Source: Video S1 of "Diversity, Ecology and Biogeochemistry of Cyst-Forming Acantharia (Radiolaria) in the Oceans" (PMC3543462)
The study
The authors use DNA sequencing of single cells, environmental sequences and sediment traps to study Acantharia, single-celled marine plankton whose adult (vegetative) stage has a skeleton of strontium sulfate spicules. Some can turn into reproductive cysts. The authors ask which groups do this, where they live and how much material they carry to depth.

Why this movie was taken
It records cyst formation under the microscope in a cell of clade B2; the text links it to Acanthochiasma sp. (order Holacanthida), watched alive in a Petri dish. The cells were probably from Mediterranean surface net tows, but the origin of this one is not stated. No stain or fluorescent marker is mentioned, so colours are probably those of the specimen and lighting. Single panel on a dark background; it opens with a title card, "Cyst formation in Acantharia". Frame interval, playback speed and scale are not given. The paper does not identify the separate objects in view.

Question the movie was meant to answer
What, if anything, changes in the cell's shape, spicules, contents and position during cyst formation?

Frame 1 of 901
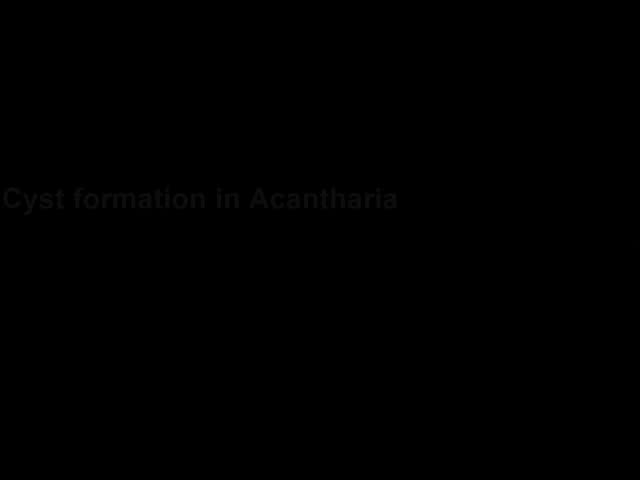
No cell is visible yet, so the acantharian's starting state is unknown: this opening frame holds only the title "Cyst formation in Acantharia".

The system to come is a single planktonic cell, linked by the paper to Acanthochiasma. In other work, vegetative holacanthids carry ten long strontium sulfate spicules that cross the whole cell through its centre, giving twenty radiating points. The central endoplasm holds nuclei and food reserves, and in some species algal symbionts. Around it, a frothy ectoplasm sends out thin axopodia that catch prey. Contractile myonemes tie the outer cell cortex to the spicules and can spread or draw in this envelope, probably helping to adjust buoyancy.

Cyst formation converts that feeding, floating cell into a compact reproductive one. Cyst-forming acantharians are known to lose their spicules and build a strontium sulfate wall. Because this mineral is far denser than seawater, the cyst sinks, and it later releases flagellated swarmers, thought to be gametes, at depth.

The movie tests how one living cell makes this change: whether the spicules are dissolved or shed, whether the cytoplasm contracts and rounds up, and whether the cell settles. Any dish-induced stress could also cause withdrawal, so a new wall would be stronger evidence for encystment than rounding alone.

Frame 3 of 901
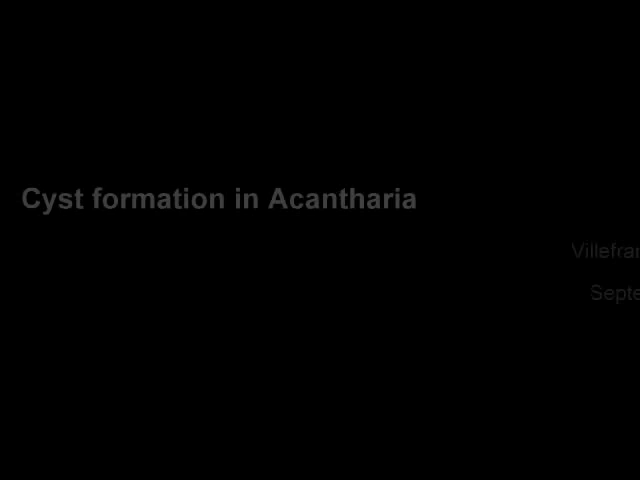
The acantharian is still not in view, so nothing can yet be said about its spicules, cytoplasm or position. The title card does add a clue to the cell's origin: a place name beginning "Villefran…" and a date beginning "Septe…" are coming in, probably Villefranche-sur-Mer on the French Mediterranean coast, in September. If this marks collection rather than only filming, it strengthens the earlier inference that the cell came from Mediterranean surface water.

In the northwestern Mediterranean, September surface water is typically warm, stratified and poor in nutrients. A cell taken from that layer would probably have been a floating, feeding adult before it began to encyst. The card does not show what triggered encystment, and the season alone cannot separate a natural reproductive switch from a response to netting or confinement in the dish.

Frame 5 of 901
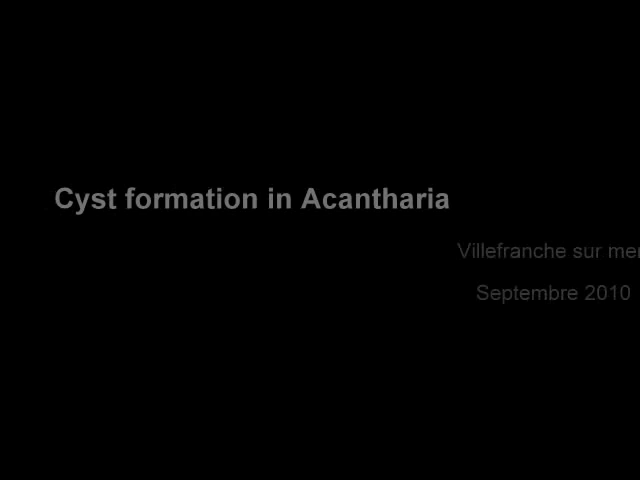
The acantharian has still not appeared, so its spicules, cytoplasm and position remain unknown. The card now reads "Villefranche sur mer" and "Septembre 2010", which confirms the place and month guessed from the partial words and adds the year. It still does not say whether these mark where the cell was collected or only where it was filmed. A Mediterranean origin is therefore well supported but not proven.

If the cell was netted there, the site suits its life cycle: deep water lies unusually close to this shore, so open-water plankton can be caught near the coast, and a dense cyst formed there could sink a long way. In a Petri dish that descent is cut to a few millimetres or so, so the movie can probably show the cell settling but not the depth it would reach in the sea.

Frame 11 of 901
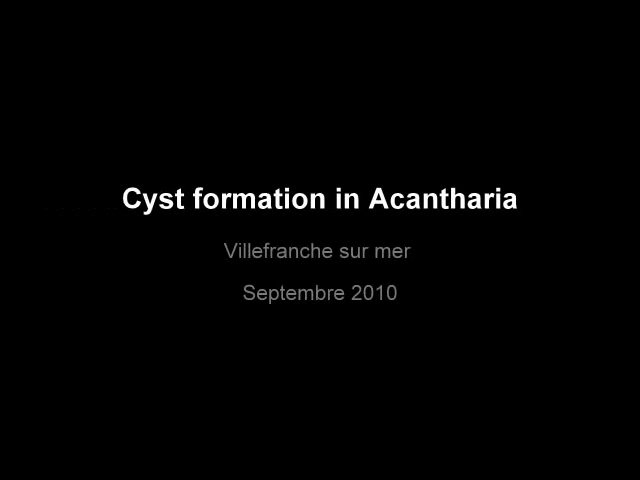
The acantharian is still not in view, so no step of encystment can be reported: its spicules, cytoplasm and position remain unknown. The title card is now complete and adds nothing to the place and date already read. It names only Acantharia, so the link to Acanthochiasma still rests on the paper, and it gives no elapsed time or scale.

That limits what the cell can later tell us. The order of its changes should be readable, for example whether spicules go before or after the cytoplasm rounds up, but not how fast mineral dissolves or cytoplasm contracts. The first view of the cell will also need care, because it may already have begun to encyst before filming started; long, intact radiating spicules with a spread ectoplasm would argue for a vegetative starting state.

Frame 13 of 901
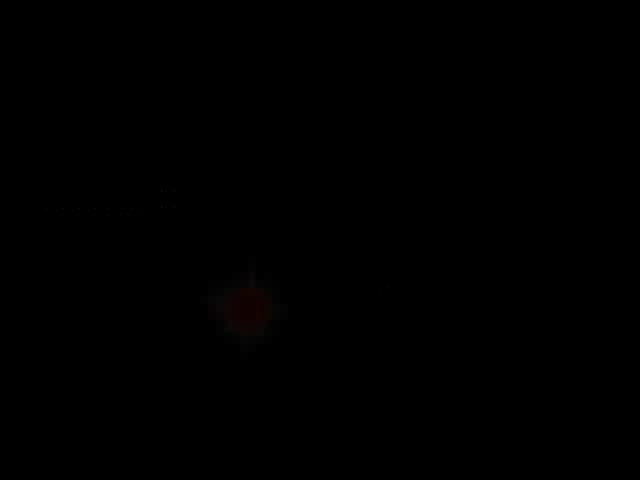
The acantharian probably comes into view here for the first time, as a compact, strongly coloured centre with a paler fringe. This fits the holacanthid plan: the centre would be the dense endoplasm, and the fringe its thin ectoplasm and emerging spicules. With no stain mentioned, the colour probably belongs to the cell; some Acanthochiasma species are known for reddish pigment, though food or lighting could contribute. If the pigment does sit in the endoplasm, it gives a natural marker for whether the contents contract, spread or stay put during encystment.

A few narrow extensions leave the fringe, the clearest a single straight one, so at least some spicules may still be present. The picture is still fading in and too coarse to count them or judge their length, so the cell could be vegetative or already partly encysted. Its appearance is the film starting, not a change in the cell.

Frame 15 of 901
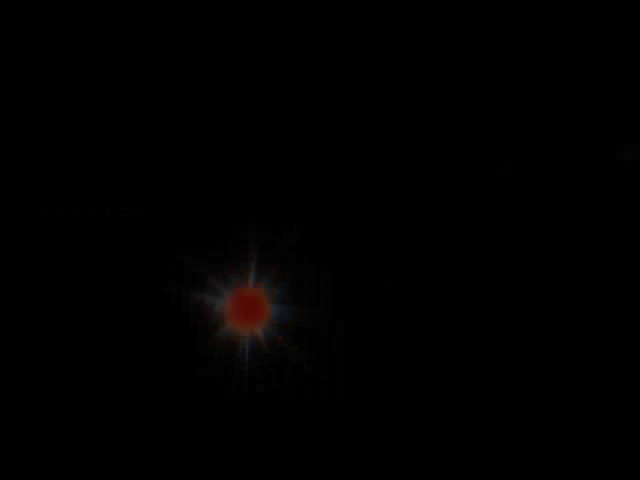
The acantharian starts the film still carrying a radiating skeleton, so it has not yet completed the switch to a smooth cyst. Several straight, pale rays now stand out around its round, pigmented centre, pointing in different directions. They are most likely strontium sulfate spicules scattering light, since axopodia would be much finer. The clearest two lie on opposite sides and line up roughly through the middle, as expected if one holacanthid spicule crosses the whole cell, although spicules joined at the centre would look similar.

Their unequal lengths need not mean that some are dissolving, because spicules tilted toward or away from the viewer look shorter. The pigment stays within a compact, sharply bounded centre, which supports its use as a marker for the endoplasm. The spread of the ectoplasm is still unclear, so early encystment is not excluded. The added detail comes from the fade-in; the cell itself shows no clear change in shape or position.

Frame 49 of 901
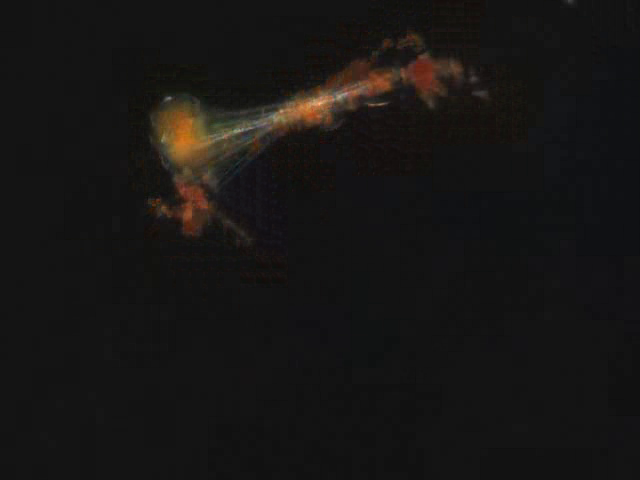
The acantharian is giving up its radial form: its spicules are no longer arranged around the body but lie in one bundle, with a rounded cell body at one end. The bundle is first an hourglass, its rods splaying on both sides of a narrow waist. If this is the same cell, the rods probably cross there unfused, as expected for a holacanthid, and the body no longer sits at their crossing point. The film jumps between dissolving shots, so the folding and the body's displacement are unseen; the doubled body is overlap, not division.

In the first bundled view, deeply pigmented lumps coat the waist and touch the body. In the next, the body has shifted away from one lump, and a cleaner fan of spicules runs to it from the waist. The cell is probably extracting its cytoplasm from the skeleton and leaving some material behind, perhaps waste or food remains, before shedding the spicules. Cytoskeletal contraction could drive this.

The body's clear, speckled rim could be ectoplasm or an early wall. Pigment also lies outside the body, so my earlier endoplasm marker is unreliable.

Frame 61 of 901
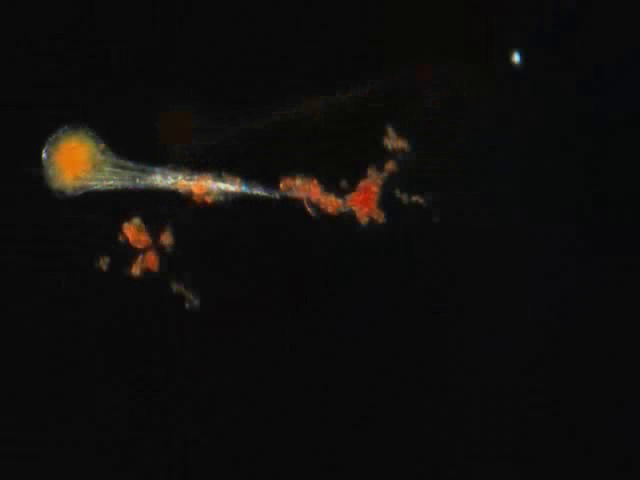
The acantharian appears to be freeing its body and spicules together from the pigmented material around them. The first view holds still. After the film dissolves to a later one, the body lies farther from both the loose lumps and the far clump, and the far end of the bundle, once embedded, is a bare point with that material lying just beyond it. One patch still clings midway. This corrects my earlier idea that cytoplasm was being pulled off the skeleton: body and bundle have stayed joined, and the lumps are left behind.

The spicules also lie closer together, tapering smoothly away from the rounded body, so folding has probably advanced. Contracting cytoplasm could draw them in, perhaps through myonemes, while clearing old food or waste before encystment; drift could also separate the lumps. Spicule loss is not yet evident: the bundle remains long, and the skipped time hides how fast it moved. The speckled rim is still not clearly a wall.

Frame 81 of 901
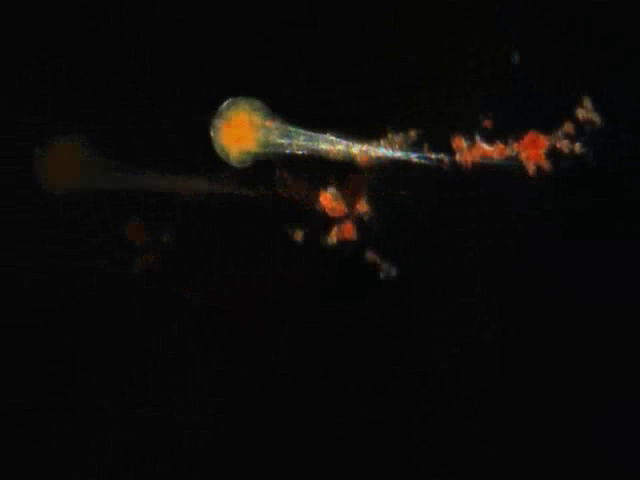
The cell keeps its body and spicule bundle joined, and the pigmented material beyond the spicule tips appears to travel with them. The first shot is essentially static. In the later one, body, bundle and far clump have all shifted body-first past the loose lumps, which keep their own pattern, while the gap from tip to clump is nearly unchanged. This corrects my claim that all the lumps are left behind: the far clump is probably still tethered, perhaps by sticky cytoplasmic strands or mucus. Drift or handling could cause the shift as easily as active movement.

The patch midway along the bundle is sparser, with some material beside the shaft, so the cell may be clearing its skeleton further. The bundle is about as long as before, which gives no sign yet of spicule dissolution. The body now has a smoother, clearer margin around its pigmented core, consistent with cortical rounding or early wall formation, but sharper focus could produce the same look.

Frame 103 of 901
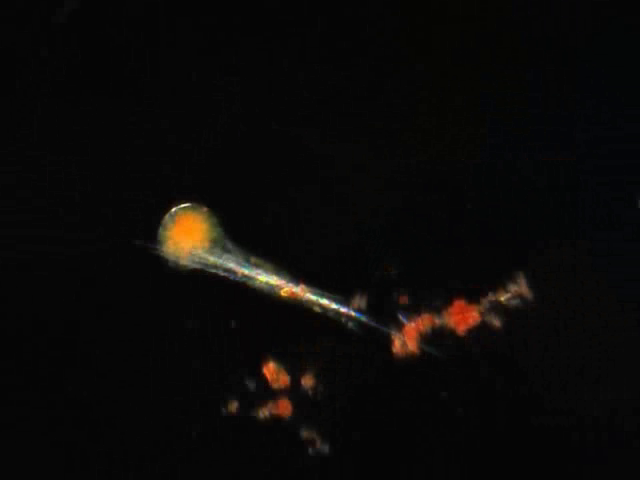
The cell is drawing its skeleton into a tighter sheaf, and its body now sits to one side of that sheaf. In the later shot the spicules fan out less where they leave the body and pass along its lower edge, with a fine spike emerging on the far side. That fits at least one unfused spicule running through or past the body, as in a holacanthid, and may precede shedding, though a changed viewing angle could contribute.

The body end swings away from the loose lumps while the far clump hardly moves relative to them. The clump's near end bends with the spicule tips, so it is probably caught on them. Thin spicule ends extend beyond this contact, which corrects my view that the bundle ended in a bare point short of the clump and offers no evidence of dissolution.

The pigmented core looks rounder under a crisp, bright cortical arc, consistent with contraction, but a cyst wall is still unproven.

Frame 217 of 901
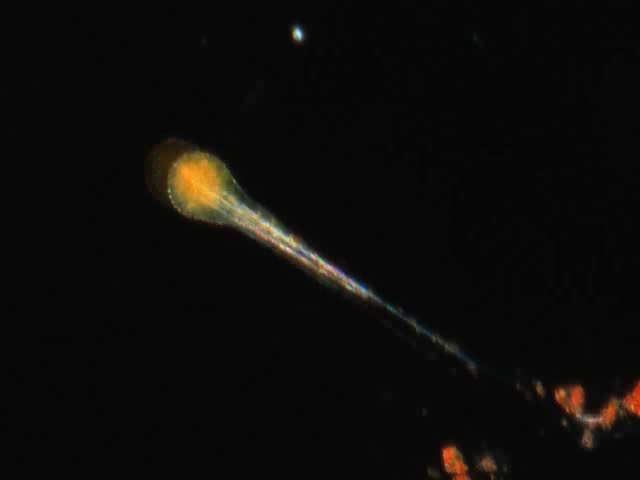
The cell is moving its body to one end of the spicule sheaf, then pulling the sheaf free of debris. The spike ahead of the body shortens, its tip draws level with the surface, and it disappears, while more spicule is exposed behind. The body has probably slid along the spicules, or drawn them backward through itself, by contracting cytoplasm around unfused rods. Tilt may explain some of the added length.

The body also becomes teardrop-shaped, with spicules entering its middle, so its earlier position beside the sheaf was not a step toward shedding.

The spicule tips first stay in the clump while the body moves away from the nearly fixed loose lumps. Later a gap opens, bridged only by faint specks, with little further change in length: the sheaf has largely come loose. The mid-bundle patch is also thinning, which fits clearance of old material.

Bright dots along the leading rim could be spicule ends or early wall mineral. The faint second body is again a shot overlap.

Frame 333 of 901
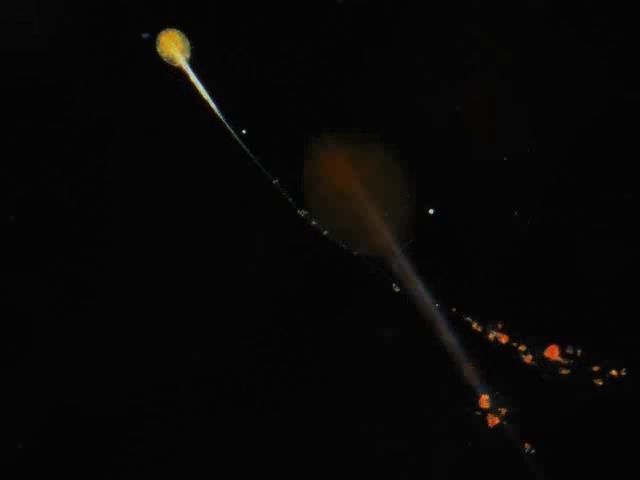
The cell is rounding up its body and stretching away from the old debris, with its spicules still in a narrow bundle behind. The teardrop shoulder, where cytoplasm had spread along the spicules, draws in until the body is nearly round with an abrupt neck, probably as contracting cytoplasm withdraws from the skeleton. The speckled rim now curves round to this neck, so a cortex or early wall may be closing around the body, though mineral is unproven.

The body keeps moving away from the lumps while nearby free particles stay almost fixed, so this is not a simple shift of the dish. Gliding, settling and local flow all remain possible.

A lower-magnification view, which makes the cell look smaller, reveals a curved line of specks running from the bundle toward the lumps. This weakens my claim that the sheaf came loose: a stretched strand of mucus or cytoplasm may still link them. Its outer part bends too much for rigid spicules, so added tail length need not be exposed skeleton.

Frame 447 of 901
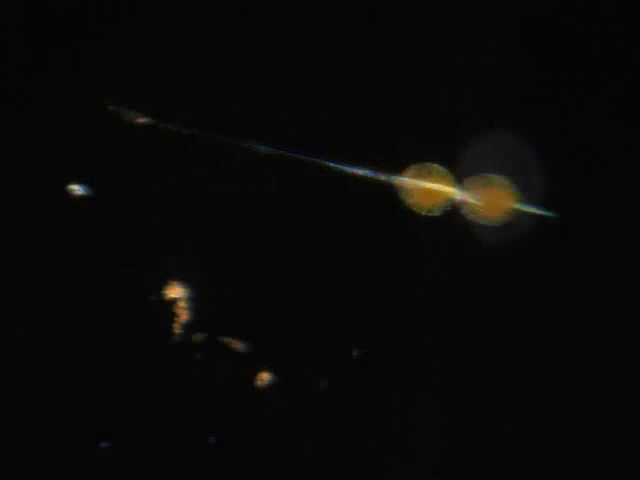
The cell is now driving its spicule sheaf forward through its body, reversing the backward slide reported earlier. A close view shows the sheaf crossing the pigmented cytoplasm to a fine tip at the leading pole. After a jump to a new orientation, a short spike projects ahead of the body and, at steady magnification, grows from about a quarter to over half a body width. Over most of these shots the bright part of the rear bundle shortens by a similar amount. Sliding of unfused rods, probably moved by contracting cytoplasm, explains this better than mineral growth, and could precede shedding. The body looks doubled only where shots overlap.

The body moves spike-first by more than two of its own widths, away from nearby debris and a bright particle that stay almost fixed. A faint thread still joins the rear to a small fixed knot and grows longer as the body leaves, supporting a stretched tether.

The body has rounded from an egg to nearly a sphere, and pigment once concentrated toward the leading pole now fills a broader central core. This fits continued compaction, though viewing angle contributes. The speckled rim persists without proving a wall.

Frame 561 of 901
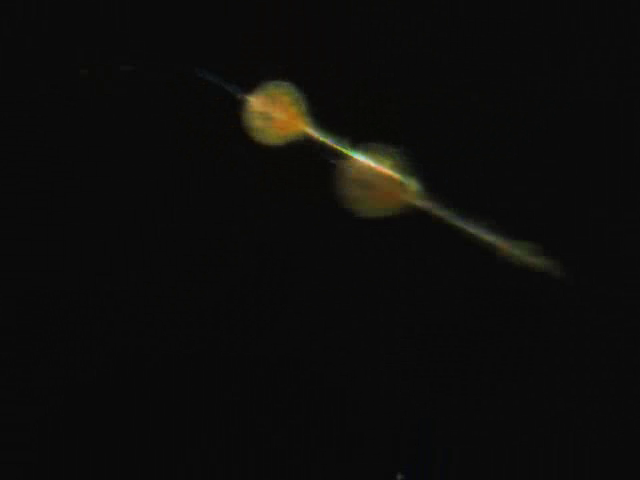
The cell breaks free of its tether and pushes its spicule sheaf through its body almost end to end, probably on the way to shedding it. The thread that joined the rear to a fixed knot is continuous at first, then has a long empty gap once the next shot clears: it has parted or thinned out of sight.

The leading part grows from about one body width to more than two, while the rear part shortens; in the faint later shot dissolving in (not a second cell), only a stub seems to remain. The whole sheaf stays about three and a half body widths long, which supports sliding over mineral growth or dissolution.

The body advances at first, then stays almost fixed while the sheaf keeps emerging, so sliding depends neither on travel nor on a pull from the tether. Contracting cytoplasm gripping the unfused rods is a likely drive.

The body, egg-shaped early on, regains a rounder outline with a narrow neck. Pigment gathers at that exit, and a pale film coats the emerging sheaf, later ending in a ragged, thickened tip. The moving rods probably drag out cytoplasm or mucus, though splaying spicule ends could look similar. No wall is evident, and the sheaf remains attached.

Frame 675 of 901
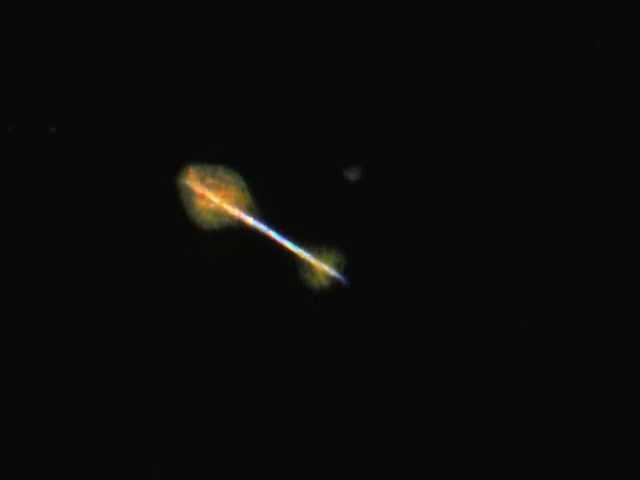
The cell has brought the rear end of its spicule sheaf to the body surface, while cytoplasm carried out on the leading part gathers into a separate bead. The trailing spike shrinks to nothing, and the body is now drawn to a blunt point around the sheaf's rear end, as if the cortex still grips it. This loss of roundness shows that compaction is not steady.

The film along the leading shaft thins as a speckled globule grows near its tip. Later the tip pokes through and the globule becomes lobed around the shaft, so it has probably slipped back slightly or the rods have pushed on. This favours dragged cytoplasm or mucus over splaying spicules at the ragged tip. Surface tension or contraction could bead it up; nothing indicates division.

The leading part no longer lengthens as the rear disappears. The sheaf looks about an eighth shorter in the later shots, but the body looks smaller in the same proportion, so a change of magnification is enough to explain it. The sheaf still spans about three and a half body widths, which gives no evidence of dissolution. The spicules remain attached.

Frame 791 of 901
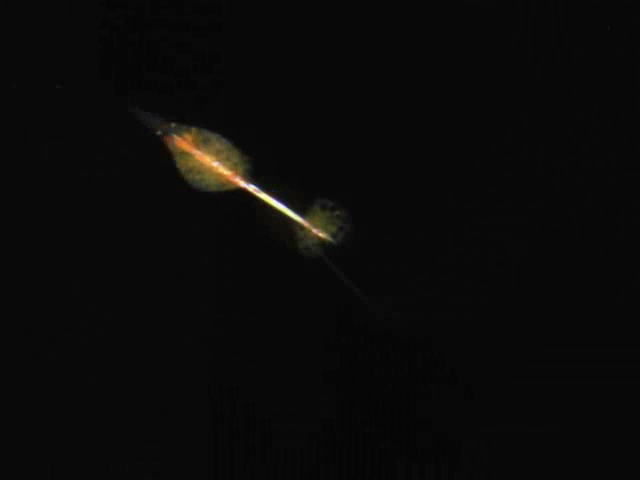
The cell briefly reverses its spicule sheaf: the rear tip, which had just reached the body surface, pokes out again as a short spike while the exposed part on the bead side shortens. The sheaf's total length stays roughly constant, so the unfused rods have probably slid back through the body without dissolving. By the last view the tip is again level with a pointed rear pole. Shedding is therefore not a steady one-way push; alternating cytoplasmic grip and release could explain it.

The body changes shape too, from pointed to round and back to teardrop, so the cortex still seems to pull on the sheaf.

The bead of stranded material first looks compact, then opens into a patchy froth with clear holes, as if its contents are vacuolating or spreading apart. A pale wisp with bright dots lies off the rear pole and persists through several shots; it could be cytoplasm or mucus left on the track of the rods. The thin line beyond the bead in the last view is only the next shot dissolving in. No cyst wall is evident, and the spicules remain attached.

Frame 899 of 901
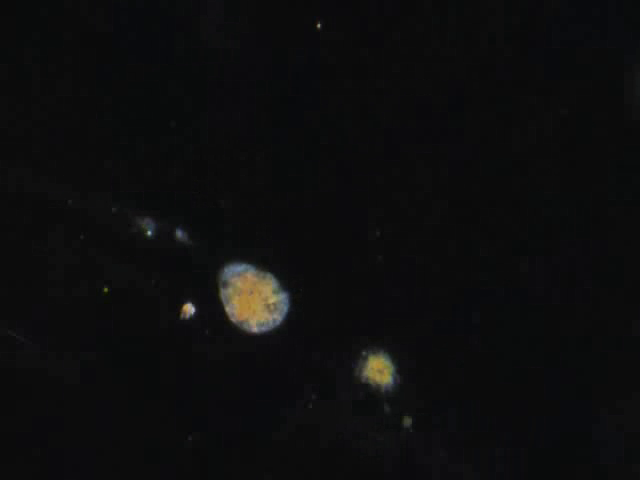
The cell has shed its skeleton. The sheaf first comes apart lengthwise: a thick spike now juts from the rear pole while a thinner shaft reaches slightly farther through the bead. The exposed skeleton spans about 3.6 body lengths, up from 2.3, with the body about the same size. That is longer than a freed spicule (about 2.2), so the unfused rods must be staggered, probably by sliding past one another. A separate spicule then lies beyond the bead, so they probably leave one or a few at a time.

After a dissolve to a later shot, the body is bare and long, straight spicules lie loose beyond the bead; at least eight are later scattered on both sides of it. Other acantharians have been reported to absorb their spicules while forming cysts (PMC11629782), but here ejection is the main visible route. In the last view they are nearly all gone, while body and bead keep their spacing; drift or handling could explain that.

The bead, first riddled with clear holes, ends as a denser clump with a frothy fringe, apart from the body: probably abandoned cytoplasm.

The bare body rounds, becomes pointed, then egg-shaped, so the sheaf alone did not cause its pointed pole. A broad, pale rim with clear, vacuole-like spots now surrounds the pigmented core. It looks more like frothy ectoplasm than a finished wall; a mineral wall and sinking remain unproven.

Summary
In other work, a vegetative holacanthid floats and feeds around strontium sulfate spicules that cross its centre unfused. To encyst, it must give up that skeleton and become compact. Here the cell first appears at frames 13–15 with spicules radiating from a pigmented centre. By frame 49 they lie in one hourglass-shaped bundle with a rounded body at one end, though the folding itself falls in a gap between shots. Through frame 333, body and bundle move away from pigmented debris, while a stretched thread trails behind; it has parted or thinned out of sight soon after frame 447. The bundle slides backward through the body by frame 217. By frame 447 it is moving forward, and by frame 675 its rear tip reaches the body surface, while stranded material forms a bead on the shaft. It slides back and forth again before frame 791. Between frames 791 and 899 the rods slide past one another and come loose, leaving a bare, pale-rimmed body that keeps changing shape. Contracting cytoplasm gripping the rods is the probable drive. The elapsed time is unknown.

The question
The movie answers this partly. Skeleton loss is clear: the spicules go from radial (frame 15) to bundled (49–81), slide through the body (217–791), separate lengthwise (after 791), and at least eight lie loose around the body before frame 899. The sheaf stays about three and a half body widths long while it slides (461–771), and a freed spicule is about as long as the whole sheaf had been. Ejection, rather than dissolution, is therefore the main visible route, although the final release is hidden by a dissolve between shots. Resorption of spicules has been reported in other cyst-forming acantharians (PMC11629782), so routes may differ. The body ends less elongated, but not steadily rounder: it finishes egg-shaped. Its main pigmented core is retained, while debris and a bead of probable cytoplasm are left outside. The body moves relative to debris (81–447), but gliding, settling and flow cannot be separated. No mineral wall or sinking is shown, so a finished cyst is unproven.

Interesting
1. The sheaf slides both ways, then its rods stagger past one another before release (frames 217–899). The cell may alternately grip and free its rods, perhaps with myonemes or other contractile cytoplasm. I am confident of the sliding and staggering, much less of the motor. Continuous side-on imaging at fixed magnification, with and without calcium or cytoskeletal inhibitors, would test it.

2. Material carried out along the spicules beads up, develops clear holes and ends as a separate clump with a frothy fringe (frames 561–899). The cell may lose cytoplasm as a cost of shedding, or discard waste or mucus. I am moderately confident it came from the cell, but unsure of its content. Membrane, DNA and lipid dyes would distinguish these.

3. The bare body becomes pointed and then egg-shaped, with a broad, pale, vacuole-like rim (up to frame 899). The cortex may stay contractile without the skeleton, while the rim could be frothy ectoplasm or the site of an early wall. I am confident of the shape change, unsure of the rim. Longer filming with polarised light, then elemental mapping for strontium, would test for mineral.

